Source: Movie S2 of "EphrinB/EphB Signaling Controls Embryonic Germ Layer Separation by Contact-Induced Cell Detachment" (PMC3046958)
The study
The authors work with early Xenopus (frog) gastrulae. They place small tissue explants on a dissected blastocoel roof (BCR, which is ectoderm), film the reconstituted boundary live, and test what ephrinB ligands and EphB receptors do there.

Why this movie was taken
It is the same-tissue combination, an ectoderm explant on an ectodermal BCR, for comparison with mesoderm explants on BCR. No knockdown or drug is mentioned for it. The membranes of the two tissues are labelled differently by mRNA injection: the test explant carries membrane YFP (shown yellow) and the BCR carries membrane GFP (shown green). The colours tell which tissue a cell comes from; they do not report signalling. Single panel, live confocal microscopy, 40x oil objective. The legend of the figure that uses this movie gives 1 min between frames; the file has 122 frames. No clock or scale bar is visible in the two frames checked.

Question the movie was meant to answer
How do cells behave towards their neighbours over time, within the explant and where the explant meets the BCR?

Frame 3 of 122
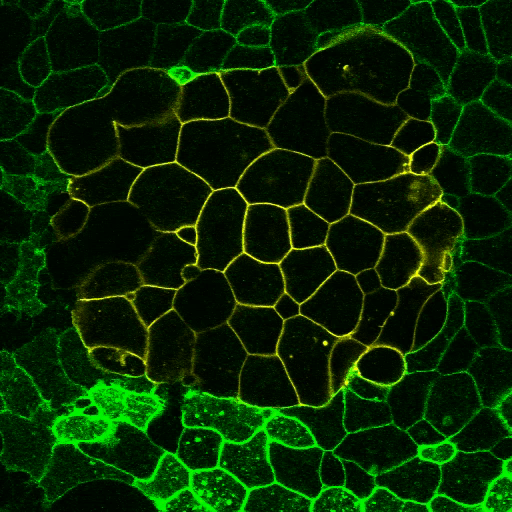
Two pieces of the same tissue, gastrula ectoderm, have been put in contact: a membrane-YFP explant sits on a membrane-GFP blastocoel roof (BCR). Ectoderm cells normally hold together through cadherin adhesions, while cortical actomyosin sets the tension at each contact and allows neighbours to be exchanged. In Xenopus, ephrinB ligands and EphB receptors signal across cell contacts, and Eph signalling can make cells pull apart. This combination asks how cells behave when both sides have the same identity, providing the reference for mesoderm on BCR.

The explant is already a cohesive sheet: its cells are polygonal and share continuous membranes that mostly meet at three-way junctions, as expected of adherent cells under cortical tension. Small rounded profiles at some junctions could be blebs, small cells or cell tips crossing the focal plane. Around much of the perimeter, explant and BCR membranes lie closely apposed, consistent with early adhesion, though one frame cannot show whether these contacts last. At the lower left a dark cleft remains, perhaps unclosed space or cells out of focus. The tissues are still largely separate, which reflects how they were assembled and is not yet evidence of sorting. The very bright BCR cells probably inherited more GFP mRNA.

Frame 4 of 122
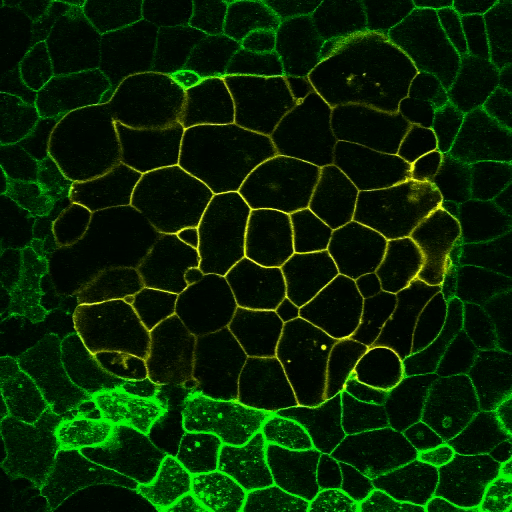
Over this minute, the explant's cells keep their neighbours: the same polygons meet at the same junctions, and even the small four-sided cell among larger ones in the lower centre persists. Adhesion and cortical tension are probably close to balanced, so contacts adjust without visible exchange. Explant and neighbouring BCR shift slightly together along the upper edge, and their membranes stay apposed there. This could reflect mechanical coupling, but sample drift would look similar. No lasting detachment or mixing is visible.

At the upper left, the indentation between two lobes of the explant margin is slightly sharper, with no distinct membrane between them. This may be a cell beginning to cleave, or two cells whose shared contact is out of focus. Membrane-YFP puncta in the large upper cell have rearranged, probably moving vesicles, though some may simply have entered the optical section.

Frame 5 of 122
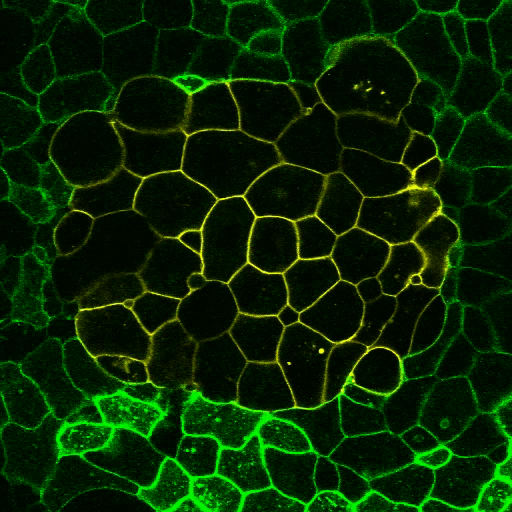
The cell at the upper-left margin is most likely completing cytokinesis. In one minute the notch between its two lobes has cut inward almost to the junction on the opposite side, leaving two rounded profiles joined at a narrow point. This favours cleavage over a shared contact that was out of focus. An actomyosin ring probably drives the furrow, which enters mainly from the free outer edge; the inner side, held by neighbours, has barely moved. The BCR membrane stays close to the notch, and both daughters remain attached to the explant.

Elsewhere explant cells keep their neighbours. Both tissues are still shifting, including BCR rows several cells away, so part of this motion is probably the whole preparation settling. The explant's interior, however, moves three to four times as fast as its lower border, so the sheet itself is being strained, by tension within it, by flattening against the BCR, or by tilt. A small rounded membrane profile has appeared at a junction near the right margin, a bleb or a small cell tip. Explant and BCR still do not mix or detach.

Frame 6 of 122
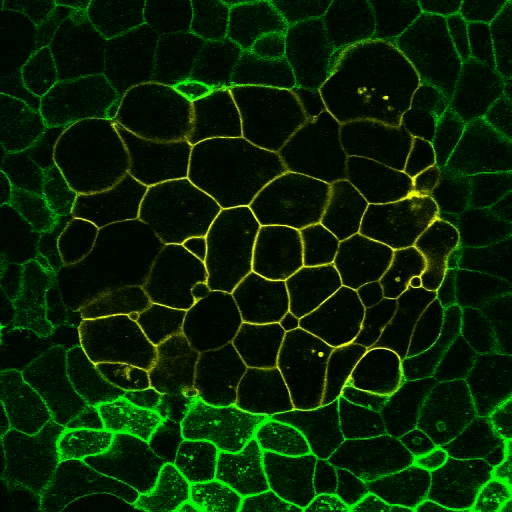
The explant is moving as one coherent sheet, and its upper-left part still shifts toward the lower border, which moves about a third as fast. Every cell I can follow keeps its neighbours, so the sheet deforms slightly instead of rearranging. The explant's upper edge moves nearly twice as far as the BCR rows above it, and the BCR cells touching that edge lengthen slightly while staying apposed. Adhesion may be transmitting pull across the boundary, but BCR at a distance is moving the same way, so settling of the whole preparation must account for a share of it and gradual tilt could contribute.

The two presumed daughters at the upper-left margin stay rounded and joined at one narrow point, consistent with late cytokinesis. The right-margin bleb-like profile persists, as do the older small profiles at junctions; those older ones are more likely small cells or cell tips than short-lived blebs. At the lower-left cleft, a BCR cell outline becomes clearer, through either protrusion or focus change, but the gap remains open.

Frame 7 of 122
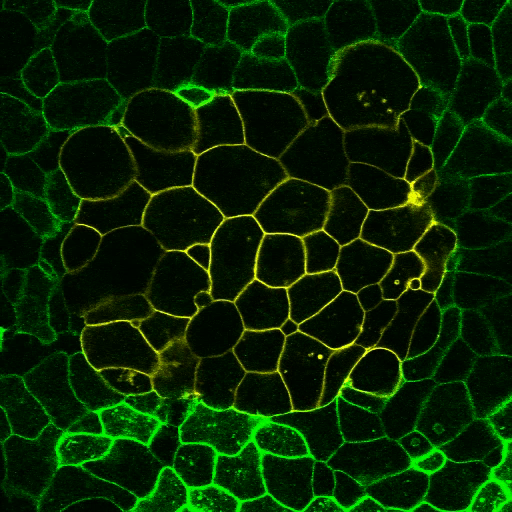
A tip of BCR membrane now reaches into the explant's outline, between the two rounded cells presumed to be daughters. A minute ago these cells met at one narrow point. Now a small membrane-GFP wedge lies there, against the inner explant neighbour. The BCR cell may be extending a protrusion into the space opened by rounding, or adhesion may be pulling its edge inward as the explant retreats. A tilted overlap is also possible, so this is not yet mixing. If the cells did just divide, any remaining bridge is outside this plane; separation alone does not prove division.

The upper-left half keeps shifting toward the almost stationary lower border, with neighbours unchanged. The small bright BCR cell wedged into the upper edge travels with it, strengthening the case for adhesive coupling. At the right margin, membrane-YFP signal thickens at one junction, perhaps through ruffling or folding. The nearby bleb-like profile persists for a third frame, long for a simple bleb, so it may be a small cell tip instead.

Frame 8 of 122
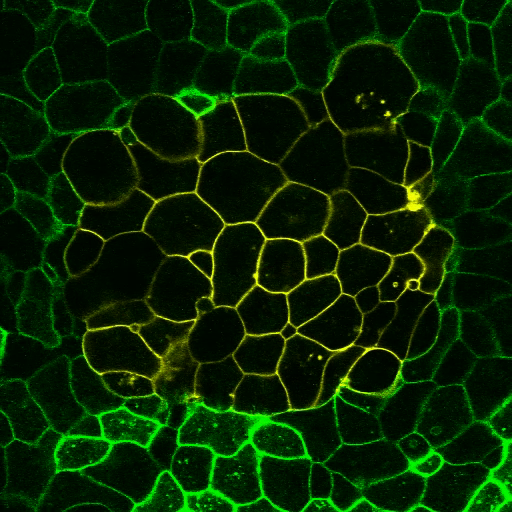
The BCR is filling the space between the two rounded, presumed daughter cells. The wedge seen a minute ago has widened into a small closed membrane-GFP profile touching their inner neighbour, and a second small BCR outline has opened behind it. A growing protrusion would look like this, as would cell tips drawn inward as the daughters part or tilt into the plane. Persistence makes the contact more convincing, but not yet mixing: no whole cell has visibly crossed.

The upper-left sheet continues toward the nearly still lower border with its neighbours unchanged. The small bright BCR cell moves with it, its point still at the junction between two explant cells, so adhesion there probably bears load. BCR rows above and to the left still drift the same way at about half the explant's speed, while those in the far upper corners have stopped, so the shared settling is dying away and local strain is easier to see.

At the right margin, the thickened membrane-YFP signal condenses into brighter clumps while the small explant cell beside it dims and narrows, so this may be membrane gathered as that cell constricts or leaves the plane. The nearby small round profile persists, further weakening the bleb reading.

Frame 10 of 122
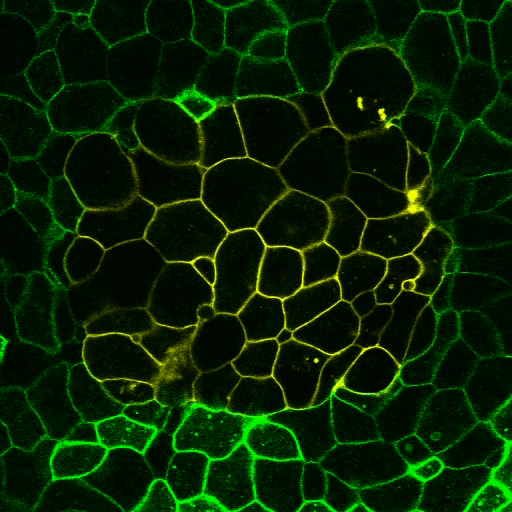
The explant deforms between edges that look increasingly anchored. Its interior junctions shift toward the lower border farther than the upper margin does, so upper-row cells lengthen slightly and lower-row cells shorten. Adhesion to the BCR probably restrains both margins while actomyosin tension or rounding-up acts inside, although progressive tilt could mimic this. Explant and BCR cells at the lower border also slip sideways together, consistent with coupling or local drift. The small four-sided cell still separates its neighbours, and I see no exchange elsewhere.

Between the presumed daughters, the membrane-GFP profile has become larger and rounder, and the outline behind it has widened. The BCR still occupies this notch, but as a cell tip or overlap rather than a visibly intercalated cell. A second BCR tip may be entering below the large upper explant cell.

At the right margin, the small explant cell beside the membrane-YFP clump is reduced to a sliver. It is probably constricting or slipping out of the plane, with its membrane gathering at the junction. Within the large upper-right cell, scattered membrane-YFP puncta gather into two bright clumps, probably clustering vesicles, though focus may contribute.

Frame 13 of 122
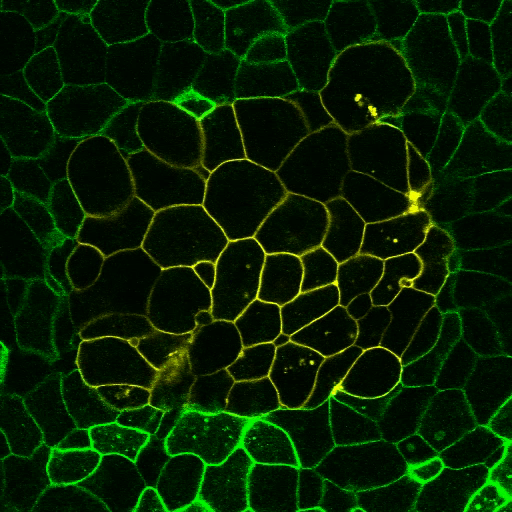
The explant keeps deforming as a connected sheet: over three minutes its middle junctions creep steadily toward the lower border while the upper edge stays put, so upper-row cells lengthen and lower ones flatten. The small four-sided cell keeps its neighbours, though its short contact with the cell to its right is shrinking. Under the right-hand presumed daughter, where several explant cells meet, the junction opens into a faint wedge of membrane-YFP, perhaps the tip of another explant cell. At the lower left, explant cells and the bright BCR cells bordering them slip outward together while the lower-right edge moves little sideways. This local, shared motion fits adhesive coupling better than whole-sample drift, though local tilt remains possible.

Of the two presumed daughters, the left one is now more elongated than round, perhaps stretched by neighbours or spreading after division. Between them the BCR profile and the outline behind it now resemble one broader cell tip, still touching the inner explant cell. A second BCR tip reaches farther under the large upper cell, so ectoderm contacts across the boundary seem to be growing, probably by wedging or protrusion. Whole-cell mixing is still not visible.

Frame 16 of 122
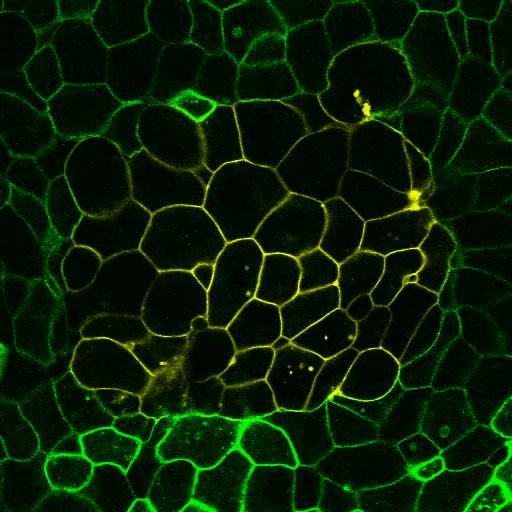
The explant's lower-left quadrant is stretching outward, and explant and BCR contacts are consolidating there. Explant cells at the left and lower-left margin move away from the centre while the upper edge holds and the right edge creeps a little the other way, so the sheet is beginning to spread. The bright BCR cells below travel with the lower-left cells, but BCR on the left side moves less, so the strip of BCR between narrows. Adhesive traction or cell spreading could do this, as could continued settling of the explant. Net outward displacement weakens my earlier rounding-up explanation.

Beside the bright BCR cells, a dark slit that opened onto the explant has closed at its upper end: the flanking BCR membranes now meet at the explant tip, probably forming new adhesions, though cell edges may simply have entered focus.

Inside, the explant is rearranging. The faint wedge under the right-hand presumed daughter has become a small membrane-YFP-bounded profile, roughly a sixth of a typical cell's area, probably a deeper explant cell rising between its neighbours. The small four-sided cell's contact with its right-hand neighbour has shrunk to a point. The BCR tip between the presumed daughters persists without whole-cell mixing.

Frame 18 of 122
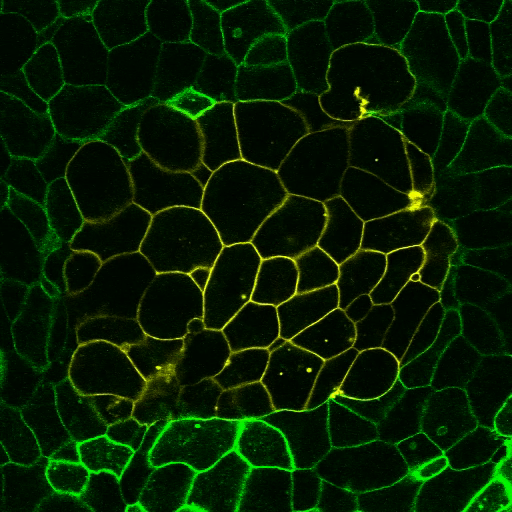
The explant's lower-left quadrant is still stretching outward, and the BCR stretches with it. Displacement is largest at the lower-left margin, while the right margin edges more slowly the other way. The large membrane-GFP-bright BCR cell beneath lengthens along the boundary, its outer end moving with the explant while its junction with the next bright cell stays put. This fits load-bearing adhesion, although explant settling could spread both tissues. The recently closed slit stays shut at the explant tip, strengthening the case for a new contact.

Near the lower centre, four explant cells now meet at a point where the small four-sided cell used to touch its right-hand neighbour. This is the midpoint of a possible neighbour exchange, with junctional actomyosin a likely driver. The new explant profile under the right-hand presumed daughter keeps widening.

The large rounded cell at the upper-right margin loses its smooth contour: its older side notch now has a shallow counterpart on the opposite flank. Cortical contraction is likely, perhaps early cleavage, but two minutes cannot separate this from transient ruffling. The right-margin profile has become a smaller, clean ring, consistent with a retracting cell tip or a pinched bleb. No whole cell visibly mixes.

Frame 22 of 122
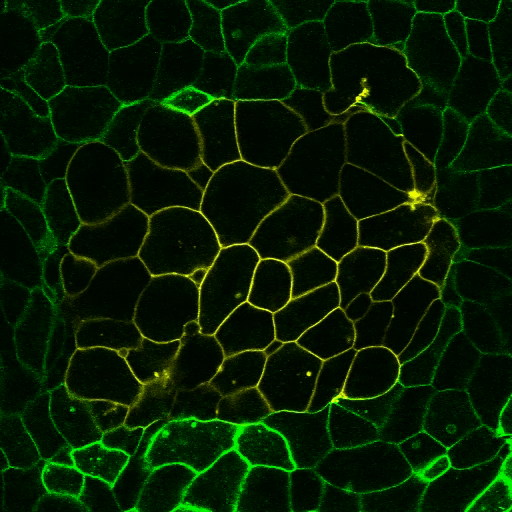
Explant cells have exchanged neighbours without opening a gap. The small four-sided cell has parted from its right-hand neighbour, and within about two minutes of the four-cell meeting the cells above and below grow a new shared contact between the two, which keeps lengthening. Shrinkage of one contact followed by growth of the perpendicular one is a complete exchange; contractile junctions and maintained adhesion probably allow it. The new explant profile under the right-hand presumed daughter has also grown to about a quarter of a typical cell, while the tiny triangular cell left of centre shrinks, as though cells rise into and sink from this plane.

The explant keeps spreading at both flanks, its left and lower-left margin faster than its right, and adjoining BCR cells move with it.

The large upper-right explant cell becomes angular, with corners toward its BCR neighbours, and its notches do not deepen into a furrow. This weakens my early-cleavage reading. Beneath it, a BCR membrane tip is clearer between this cell and the rest of the explant, so contact across the boundary is growing without visible whole-cell intercalation. The right-margin ring shrinks to a dot and disappears over about three minutes, consistent with resorption or a tip leaving the plane.

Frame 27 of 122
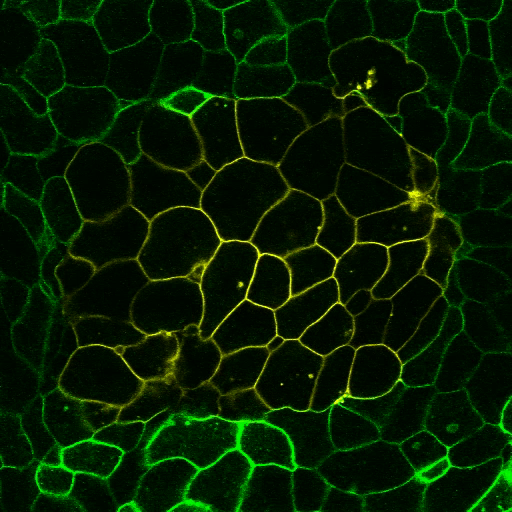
Inside the lower-left explant, two neighbours are probably remodelling a shared contact. A diffuse membrane-YFP patch gradually condenses into a definite border, mostly over the last two minutes, and the cell on its left gains a nearly complete outline. A slanted or folded contact turning upright would do this, as would a cell rising into the plane. The rounded cell just above widens late in the interval. It may yield to this change, or it may be a mitotic cell elongating, but no furrow has formed.

The tiny triangular cell left of centre blurs and is squeezed almost shut, while the small cell that appeared below the right-hand presumed daughter enlarges further. Membership of this plane is still changing. The contact made by the recent exchange persists. The left flank continues outward slowly, and the right creeps too.

The large upper-right cell shifts a little away from the explant, its BCR-facing side bulging into lobes while its lower-left corner draws in. Simple flattening looks too static: cortical contraction with blunt protrusion fits better. A BCR tip stays wedged at the lower right of this contact, and a small membrane-YFP-lined space opens where the corner withdrew, so the cell loosens from some explant neighbours without leaving them. Its clustered membrane-YFP puncta separate into smaller clumps, probably moving vesicles.

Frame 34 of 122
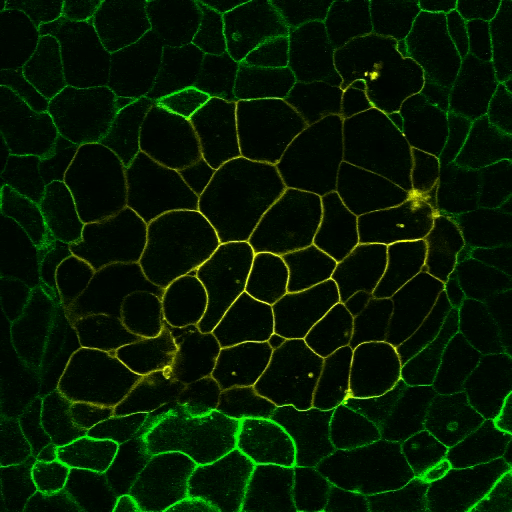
A cell inside the lower-left explant divides without breaking the sheet. It stays broad for about a minute, then notches form on opposite flanks, deepen toward each other, and within about four minutes leave two rounded profiles pressed together. This speed and two-sided ingression fit an actomyosin cytokinetic ring; the bridge and chromosomes are not visible. The left daughter's fainter outline suggests that it lies partly out of the plane. Surrounding cells keep contact, so adhesion yields to rounding without tearing.

Below the daughters, the remodelling border remains ruffled, and a small membrane-YFP ring appears at its lower end, probably a bleb or membrane fold. The tiny triangular cell above them is squeezed out of view, whereas the new cell below the right-hand presumed daughter has reached nearly half a typical cell's area.

At the upper right, a small compartment walled by membrane-YFP bulges into the large cell's explant-facing side, probably another explant cell tip entering where that cell had drawn back. The large cell makes no further advance into the BCR, leaving penetration unproven. The BCR tip between the earlier presumed daughters persists.

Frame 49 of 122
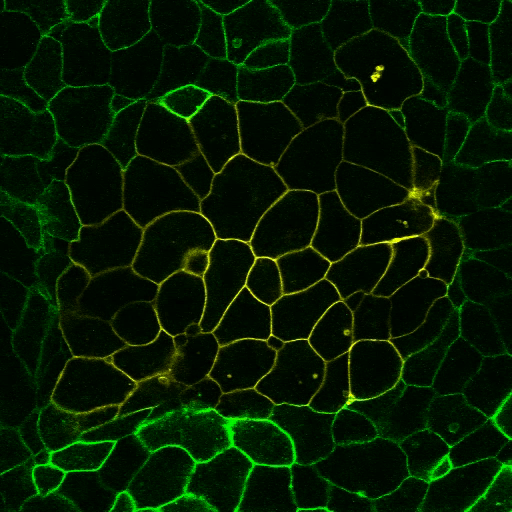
The divided pair is settling back into the lower-left epithelium as cells that stay in contact. Over these 15 minutes the right daughter grows corners and longer contacts with its neighbours, while the left stays rounder. After mitotic rounding, lower cortical tension and renewed adhesion would do this. Beneath them, small rounded membrane-YFP profiles persist at a junction, as blebs or cell tips. Above, where the tiny triangular cell vanished, a diffuse cup appears after about ten minutes and closes into a ring, probably a cell tip re-entering the plane. The sharpened border blurs again.

The cell that emerged below the right-hand presumed daughter now has about two-thirds of a typical cell's area and holds its neighbours apart, so the sheet gains a member here.

The left flank edges outward; BCR cells below it flatten and elongate. BCR cells beside it show speckled surface membrane, as if the plane now grazes them, and a small dark pocket opens between two of them and the explant margin, a local gap or a step in height. The small explant cell at this flank starts to shrink.

The large upper-right cell loses its lobes and becomes smoother without advancing into the BCR, which favours reversible cortical contraction. No whole-cell mixing is visible.

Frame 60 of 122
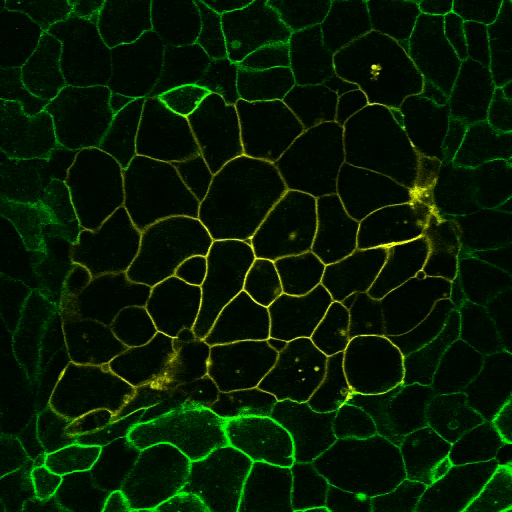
A small explant cell rejoins the left-centre of the sheet. The diffuse ring grows over about six minutes into a cell with sharp sides and corners shared with neighbours, at the junction where a tiny triangular profile had earlier closed, so it is probably the same cell's tip rising again, not a bleb. Local tilt could also reveal it. In Xenopus deep-ectoderm explants, cells emerging into or leaving the imaged plane mark radial intercalation [PMC4865533]. Traffic here runs both ways: a large round cell in the lower left has narrowed to little more than half its early area, and a small cell at the left flank to about half its size 11 minutes ago.

At the lower-left margin, a blurred explant profile becomes a closed, elongated outline pointing outward between explant and BCR. Protrusion along the boundary would do this, as would a flattened cell coming into focus. The bright BCR cells below slide outward slightly with it, while the interior hardly moves.

Near the lower-right margin, a cell loses its corners and becomes almost circular without detaching, probably through mitotic rounding, with no furrow yet. At the right margin, membrane-YFP signal spreads into a diffuse sheet, suggesting slanted or ruffling membrane. The dark pocket at the left flank stays open. No whole-cell mixing is visible.

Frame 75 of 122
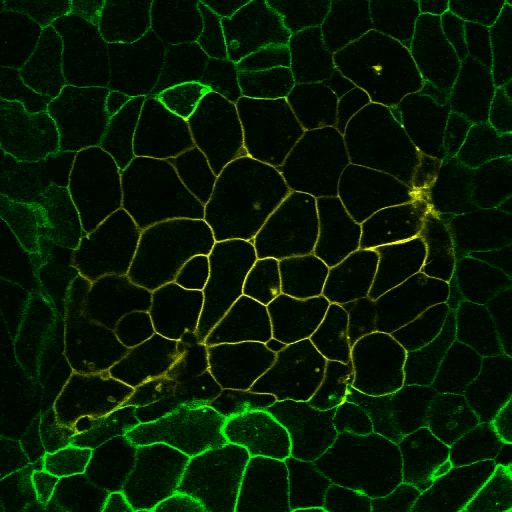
Outward spreading of the explant has stalled and slightly reversed. Both flanks sit a little farther inward, left-centre junctions shift toward the middle, and the contacts stay intact. Residual cortical tension may now balance adhesion to the BCR, though slow drift or tilt could contribute. The cell that emerged below the right-hand presumed daughter is now as large as its neighbours, while the small cell at the left flank has dwindled to a blur, so cells keep entering and leaving this plane although the margin is still.

At the lower-left margin, the outline pointing along the boundary rounds and shrinks steadily to a small ring. My protrusion reading would need a retracting tip; a cell tip leaving the plane fits equally well. Beside it, the diffuse membrane-YFP patch narrows into a clearer border, mostly in the last five minutes. A slanted contact may be straightening, but it has sharpened and blurred before.

The rounded cell near the lower-right margin regains corners and lengthens without a furrow, which weakens the mitotic-rounding reading and favours reversible contraction. At the junction just below it, a membrane-GFP tip brightens, with spots beside the explant membrane, perhaps a BCR protrusion or internalised membrane. No whole cell visibly mixes.

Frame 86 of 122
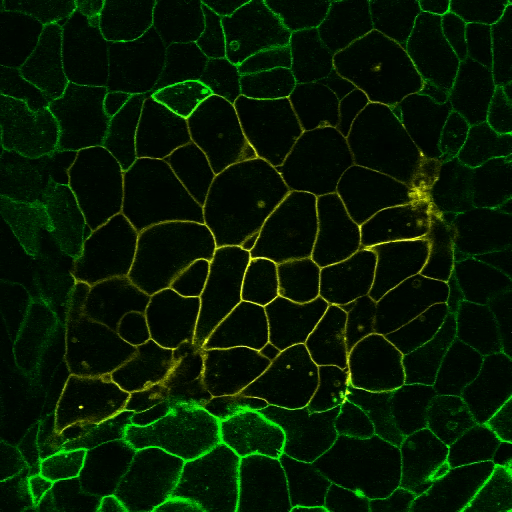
The explant's flanks remain stalled, but its lower interior creeps toward the lower-left margin, and the bright BCR cells beneath slip the same way. Explant and BCR remain mechanically coupled there, probably through adhesion, though slow local drift could contribute.

Below the large central cell, a contact between two explant neighbours shortens to roughly half its length, and a small membrane-lined pocket appears beside its upper end. Junctional actomyosin could be contracting it, an early step toward neighbour exchange; a tilting contact could look similar. The contact still exists, so no exchange has occurred there. The small four-sided cell opens but keeps its neighbours.

The left daughter's round profile shrinks, probably because it is sinking out of the plane; incorporation is incomplete. The large round cell in the lower left has become a narrow dark profile with a slanted, diffuse wall, as neighbours close over it or it constricts. The lower-left ring flattens to a sliver but can still be traced. At the left flank a small BCR wedge opens between two explant cells. The diffuse patch brightens briefly, then blurs again. Membrane-GFP spots near the lower-right margin persist, without visible whole-cell mixing.

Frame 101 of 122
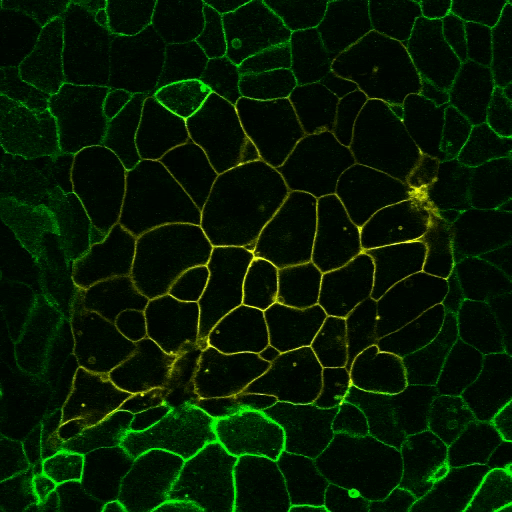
The lower-left explant is closing around a cell that is leaving this plane. The dark space there is what remains of a large round explant cell, now a slit with ruffled, slanted walls. The cell to its right extends its lower corner into it, while the neighbour above gradually loses its pointed tip. Sinking of the dark cell, its constriction, or spreading of neighbours over it could do this; some open space may also lie within the slit.

At the lower-right rounded cell, another exchange is under way. The middle of three neighbours along its upper side loses its contact, which shrinks to a notch, and the two flanking cells meet there. The notch is therefore a junction being remodelled, not a cleavage furrow. Below the large central cell, the pocket closes and the short contact brightens almost to a point, without exchange.

The left flank draws inward while the bright BCR cells edge slightly outward, so coupling there looks less rigid than I described. Between two left-margin explant cells, a BCR tip broadens into a wedge, perhaps as their contact retracts, and the dark pocket just below has nearly closed. At the lower-left margin the explant ring reopens. Nearby lower-right membrane-GFP spots diminish, and the left daughter's profile stops shrinking.

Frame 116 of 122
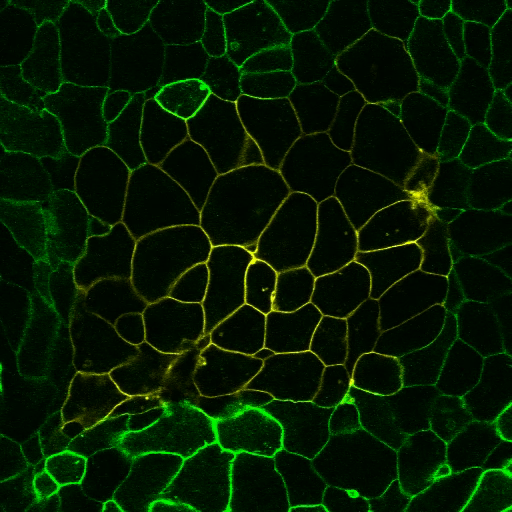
The explant completes a neighbour exchange beside the lower-right rounded cell. The middle cell no longer touches it, and the two flanking cells grow a new contact that reaches about a third of a cell diameter. As it lengthens, the notch flattens into an ordinary corner. Contraction of the old contact and zippering of the new one would do this, and the tissue stays closed throughout.

Around the shrinking dark cell in the lower left, the membrane-YFP knot at its upper end resolves late in the interval into straighter, narrower contacts between neighbours, as if they were zippering together or a folded tip had flattened. Farther down, a dark slit persists with small lobes along its right-hand wall, so the cortex there remains active. The small four-sided cell flattens but keeps its neighbours. The short contact below the large central cell remains almost a point.

Beside the left flank, BCR cells whose surfaces looked speckled regain clearer outlines, probably as their edges re-enter the plane, and BCR again lines the margin where the dark pocket had been. The BCR wedge between two explant cells opens into a closed triangular profile, without visible whole-cell mixing. At the lower-left margin the small ring stays open.

